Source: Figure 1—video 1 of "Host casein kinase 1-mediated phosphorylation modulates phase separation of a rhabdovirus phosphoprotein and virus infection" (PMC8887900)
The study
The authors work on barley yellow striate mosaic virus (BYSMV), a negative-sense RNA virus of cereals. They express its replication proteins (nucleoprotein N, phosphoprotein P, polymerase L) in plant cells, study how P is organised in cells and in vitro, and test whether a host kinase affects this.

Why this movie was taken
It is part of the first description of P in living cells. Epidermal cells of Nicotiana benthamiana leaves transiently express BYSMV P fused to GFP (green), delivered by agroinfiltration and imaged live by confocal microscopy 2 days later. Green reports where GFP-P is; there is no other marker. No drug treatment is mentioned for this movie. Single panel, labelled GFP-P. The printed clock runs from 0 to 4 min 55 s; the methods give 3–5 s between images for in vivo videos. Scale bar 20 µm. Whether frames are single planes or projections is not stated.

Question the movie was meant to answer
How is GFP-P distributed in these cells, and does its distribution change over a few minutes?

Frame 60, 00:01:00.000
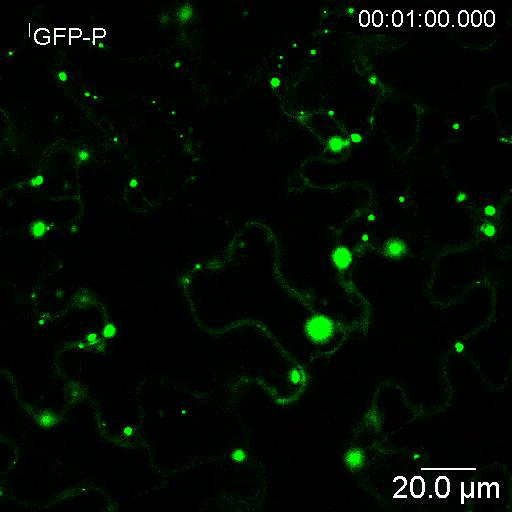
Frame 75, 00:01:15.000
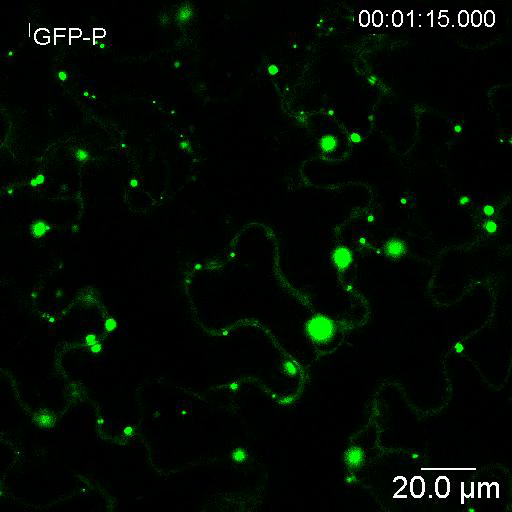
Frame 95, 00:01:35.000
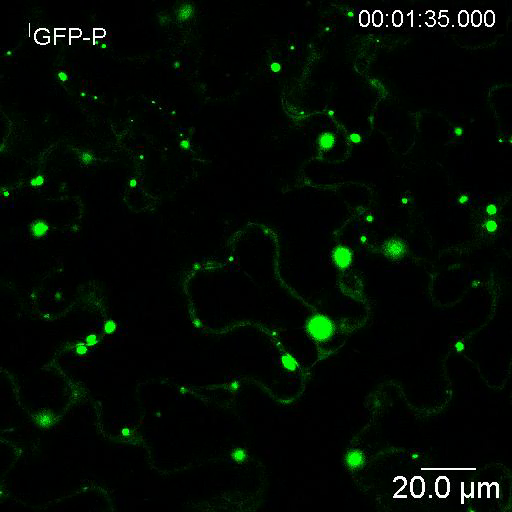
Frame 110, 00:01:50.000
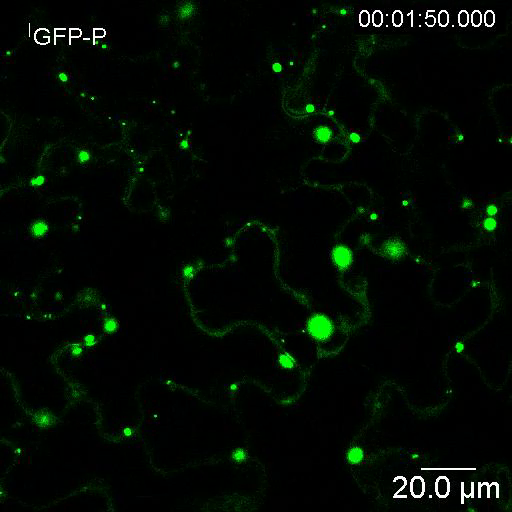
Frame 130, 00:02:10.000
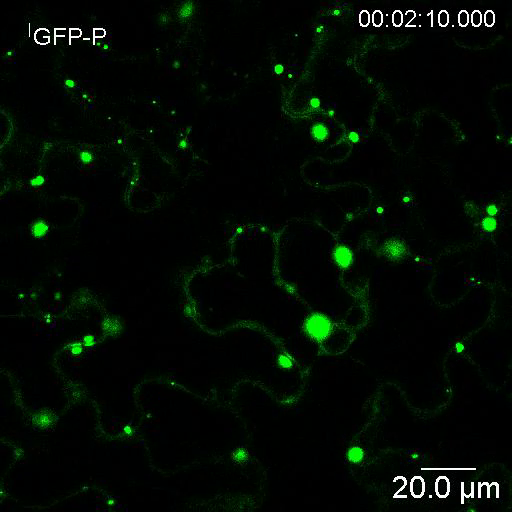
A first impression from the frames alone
One P body stretches along the wall while moving through the bend, then becomes round again. Seen: the body is roundish in the bend until about 0:50, then moves up the wall by roughly 8-10 µm in about 80 s. Between about 1:00 and 1:50 it is clearly elongated along the wall, at times flanked by thin parallel lines of cytoplasm, and it is rounder from about 2:05 onward. The notes do not mention this. Inference: reversible deformation of a single body in narrow cytoplasm would test liquid or soft behaviour without relying on fusion, and rounding over tens of seconds would give a relaxation time. Two bodies on opposite sides of a wall, or one crossing the plane obliquely, could also look elongated.

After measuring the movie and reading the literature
Body near cell wall looks stretched, probably isn't
One viral protein droplet sliding along a plant cell wall looks stretched for about 100 seconds, but it only looks narrower and not longer, and a dark line beside the wall cuts its image, so the apparent stretch is more likely an imaging effect than a real change of shape, although real flattening cannot be excluded.

First, what is missing: deciding between a real shape change and an imaging effect needs a wall or membrane marker, z-stacks and unsaturated signal. None exists for this movie, and the claim rests on one body in one pass.

When BYSMV P is made in leaf cells it condenses into bodies that drift along the cell edge. One body, passing a bend, appears to stretch and then round up. The motion is real: 8-9 µm between about 0:45 and 1:50. The outline also changes: aspect ratio rises from 1.17 (7 images) to 1.79 (4 images) and settles at 1.04 (10 images) after 3:00, nearly a minute later than first described.

But the change is one of width. From 0:25-0:55 to 1:05-1:20 the long axis goes from 5.4 to 4.8 µm while the short axis falls from 4.7 to 2.7 µm and visible area nearly halves. In the late rounding the length stays at 4.8 µm while the width grows. A drop relaxing in the plane of the image should shorten. Flattening with the extra volume out of plane remains possible.

The 'parallel lines' are one strip beyond a dark gap on the wall side. The gap is present in 23 of 26 images, at a nearly fixed wall position while the body slides past. That suits an image cut by the wall. A toy sphere crossed by a dark stripe can reproduce the observed length and aspect ratio: 40 of 972 parameter sets match, maximum 1.88. Off the wall, the same body is round (5 images).

Three measurements weaken this reading. The strip follows the body closely, but so does light on the body's opposite side (r=0.996), so lock-step only ties the strip to this body's light. Another body is oval along its wall, up to 1.48, with no clear strip. And my automatic strip search could not separate strips from neighbouring bodies, leaving only two further examples seen by eye. I therefore put an imaging effect at about 55% and true flattening at about 30%.

No other movie can test this (0 of 3 show a body moving along a wall). The passages and figures examined treat trafficking, fusion and localisation, not shape at walls. Fusing pairs there become one body within about 6 s, so a ~100 s non-round shape, if real, would need lasting confinement and gives no relaxation time. Reversible deformation at a barrier was already stated for Negri bodies. What remains is a caution about reading condensate shape beside plant cell walls from this kind of movie.

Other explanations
1) Real reversible flattening of a soft droplet between wall and vacuole, ~30%. For: high AR only at the wall; the oval body near (325,117-141) without a clear strip. Against: no in-plane lengthening and area not conserved, so the missing volume would have to go out of plane; it becomes round while still beside the wall. Not excluded without z-stacks.
2) Two bodies, or bright cytoplasm of the neighbouring cell, making the strip, ~10%. Against: the strip stays with the body while it slides up to ~19 px (r=0.97-0.98, n=26). For: a real pair around (90,344) lies close together.
3) Stretching by streaming or actin pulling, ~5%. Against: length does not follow AR (r=-0.13), and AR stays ~1.5 (threshold 200) while nearly stationary at 2:00-2:45.
4) Noise or threshold choice: rejected as sole cause; same trend at thresholds 150 and 200 over many images.

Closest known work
Nearest opened: PMC5498545 (Negri bodies, 2017; opened by keyword): viral factories are near-spherical (axial ratio <1.2 in 70%) and 'can reversibly deform when encountering a physical barrier', inferred from vesicles crossing them. Same idea as the first reader's; differs in virus, cell and barrier. What would be left as new is only a plant case at a wall, and that is not established here.
PMC12366689 (rice stripe mosaic virus P in N. benthamiana, 2025; opened by keyword): same assay; granules move, fuse and split; no shape relaxation in the passages read.
PMC10607852 (imaging pitfalls for influenza condensates, 2023; opened by keyword): focal plane and projection affect apparent shape. Same kind of caution, no cell walls.
PMC9767369 (rabies P/N condensates, 2022; opened by keyword): loss of spherical shape late in infection.
PMC10191439 (stress granule shape; not opened, abstract only).
A search for wall refraction artefacts gave no direct match.

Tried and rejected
Stretch at constant projected area (length constant, area falls). Relaxation time from AR (width recovers at constant length). Strip lock-step as proof of an optical ghost (opposite-side control equally locked, r=0.996). Automatic strip counting (27 of 148 body-images, many of them neighbours). Edge steepness (saturated and merged with strip). General rule that AR follows width rather than length: not general; in many of the 19 tracks length correlates positively with AR, though those bodies vary little. Sensitivity check: in vitro droplets read as round (median AR 1.06) with a tail up to 2.39 at the 99th percentile from touching or fusing droplets.

